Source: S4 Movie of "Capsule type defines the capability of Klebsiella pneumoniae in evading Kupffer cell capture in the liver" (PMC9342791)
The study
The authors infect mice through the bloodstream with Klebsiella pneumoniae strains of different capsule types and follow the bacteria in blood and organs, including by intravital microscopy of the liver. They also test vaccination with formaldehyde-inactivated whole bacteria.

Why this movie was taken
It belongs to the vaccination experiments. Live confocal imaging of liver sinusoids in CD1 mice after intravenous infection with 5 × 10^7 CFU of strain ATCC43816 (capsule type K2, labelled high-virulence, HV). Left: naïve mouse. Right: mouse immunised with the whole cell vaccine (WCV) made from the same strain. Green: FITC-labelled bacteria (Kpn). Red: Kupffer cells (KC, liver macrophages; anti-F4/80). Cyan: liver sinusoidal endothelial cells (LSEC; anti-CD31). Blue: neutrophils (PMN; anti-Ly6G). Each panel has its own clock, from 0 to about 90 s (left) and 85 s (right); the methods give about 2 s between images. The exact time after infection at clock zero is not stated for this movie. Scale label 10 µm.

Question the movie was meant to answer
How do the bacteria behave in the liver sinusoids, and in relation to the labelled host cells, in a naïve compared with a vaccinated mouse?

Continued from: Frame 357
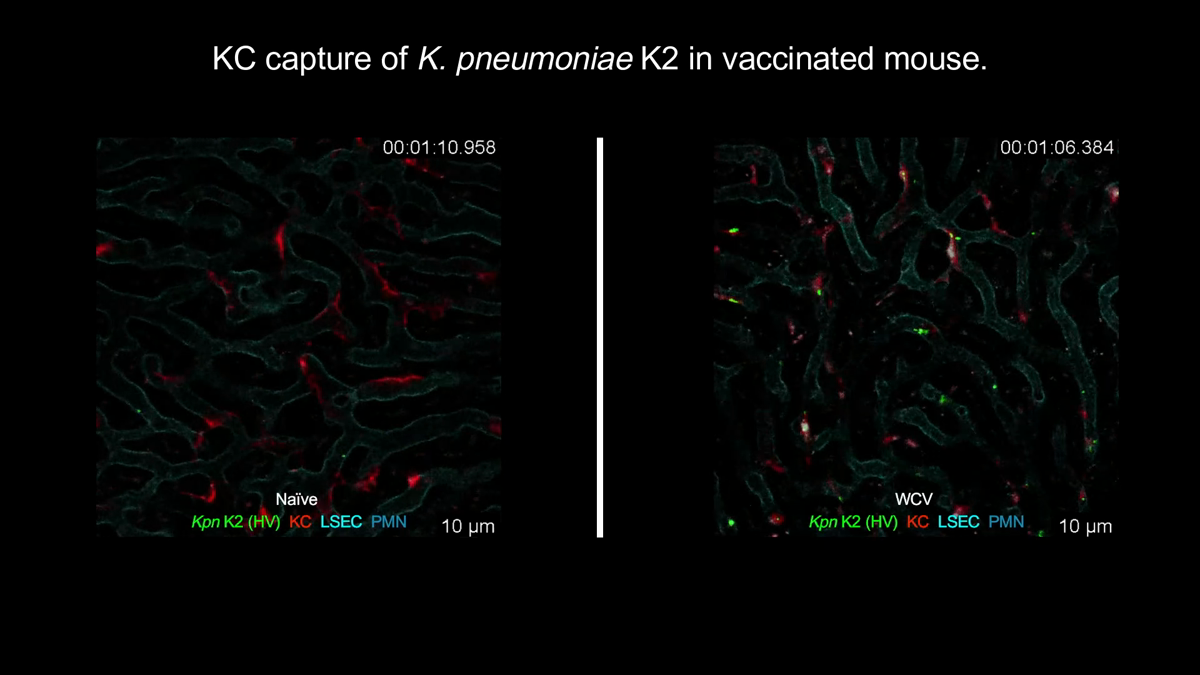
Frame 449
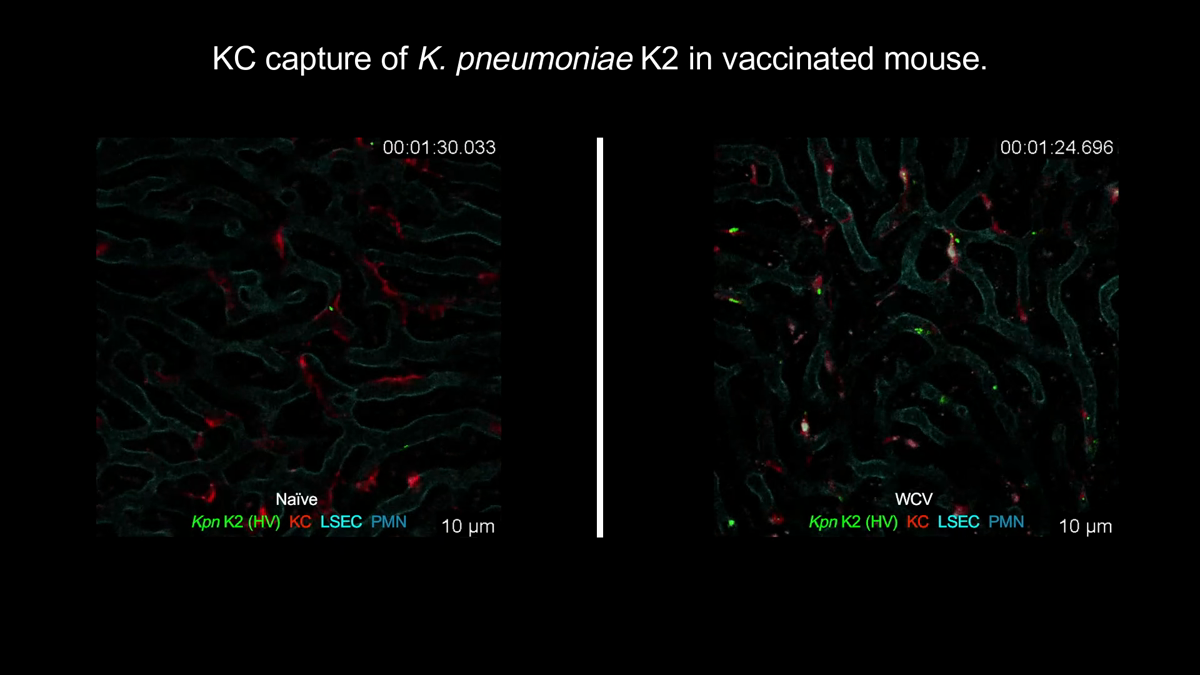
Kupffer cells in the vaccinated liver end the movie still holding their catch, so these contacts now look like durable anchoring. The row in the upper curved sinusoid, the bacteria on the upper-branch Kupffer cell, the elongated pair on the left-edge process and the bacterium on the left-hand Kupffer cell stay put for another 18 s. The clump brightens beside a small F4/80-positive process at 77–79 s, then dims as focus shifts back, so the dimming is not evidence of detachment or digestion. Farther along the curved vessel, three bacteria show at 77–79 s but only one at 84.7 s, again following focus. No F4/80 signal lies beside them, but that signal has fallen to about a third of its starting level through fading and focus drift, so a dim macrophage process could be missed and endothelial tethering is only possible.

The naïve liver still receives bacteria. One lies beside the elongated Kupffer cell at 88.5 s but is gone at 90.0 s, when another touches a more central Kupffer cell, too late to judge its hold. Against a sinusoid wall, away from F4/80 signal, an elongated bacterium or pair sits at 76–82 s and again from 84.7 s to the end, edging slightly along the wall. Detention there is an exception, and not on a Kupffer cell.

The contrast fits vaccine-induced antibody making encapsulated bacteria grippable, through Fc or complement receptors. The movie tests neither mechanism, and shows neither uptake nor killing.

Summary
The liver filters blood through sinusoids where Kupffer cells must grip bacteria against flow. In the naïve mouse, bacteria kept arriving throughout the 90 s, but Kupffer cells retained none visibly. Only about one spot in six was still in place at the next image, 0.76 s later. The longest clear Kupffer cell contact, at 57.2–59.5 s, ended in departure; the one at 90.0 s came too late to judge. The exception was a sinusoid wall away from F4/80 signal, where bacteria crept or sat for several seconds at a time from about 37 s onward.

In the vaccinated mouse, about ten bacterial spots were present at clock zero, so capture had probably begun earlier, and about nine in ten spots stayed in place between images. A large clump, the bacterium on the left-hand Kupffer cell and one in the upper curved sinusoid kept their sites to 84.7 s. Kupffer cells added more: a bacterium travelled down a sinusoid and docked at 2.3 s, another body landed at 23.7 s and lay along the macrophage by 26.7 s, a row grew in the curved sinusoid from about 26 to 52 s, and a bacterium stayed near the upper-branch Kupffer cell from 58.0 s. Not every hold lasted: one bacterium left an upper sinusoid at 19.8 s and a pair left the looped sinusoid by 40.4 s, neither with visible F4/80 signal. Antibody coating, engaging Fc or complement receptors, probably explains the grip. Uptake and killing were not shown.

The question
Partly. The behaviour differs clearly: bacteria mostly pass through naïve sinusoids but mostly stay fixed in vaccinated ones, many on or beside Kupffer cells. The frames at 18.3, 56.5 and 84.7 s (vaccinated) show the same sites occupied; those at 19.1, 60.3 and 90.0 s (naïve) show specks mostly in changing places. Kupffer cells are plentiful in both, so their absence does not explain the difference.

The partner cell is less certain: some held bacteria have no F4/80 signal beside them, while focus shifts and fading F4/80 signal can hide contacts. Neutrophils had no evident role: one passed through the naïve field at 64.1 s, and a leukocyte of uncertain type crossed the vaccinated field at 40.4–43.5 s without visible bacteria. One field per condition and an unknown start time leave the effect's size, its cause and bacterial fate unresolved.

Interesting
1. In the vaccinated liver, several bacteria stay for tens of seconds with no visible F4/80 signal beside them. Endothelium may tether antibody-coated bacteria; for pneumococci, vaccine-elicited anti-capsule antibodies are reported to boost clearance by both Kupffer cells and sinusoidal endothelium (PMC11900858). Confidence is moderate to low, because F4/80 appeared beside one such site when focus shifted, and naïve bacteria can also linger at a wall. Fast z-stacks, Kupffer cell depletion and FcγRIIB-deficient mice would test this.

2. Bacteria gather at a few sites, forming a row in the curved sinusoid. Bound bacteria might snag others through antibody cross-linking, or one Kupffer cell may simply sit where flow delivers more. The clustering is fairly sure, its cause a guess. Comparing intact IgG with monovalent Fab, while mapping flow, could separate these.

3. Pale patches mark several vaccinated Kupffer cells from clock zero but are not evident on naïve ones. They could be adherent neutrophils or neutrophil material, autofluorescence, or overlapping signals. Confidence that they reflect vaccination is low. Separate channels, uninfected vaccinated controls and a second neutrophil marker would help.

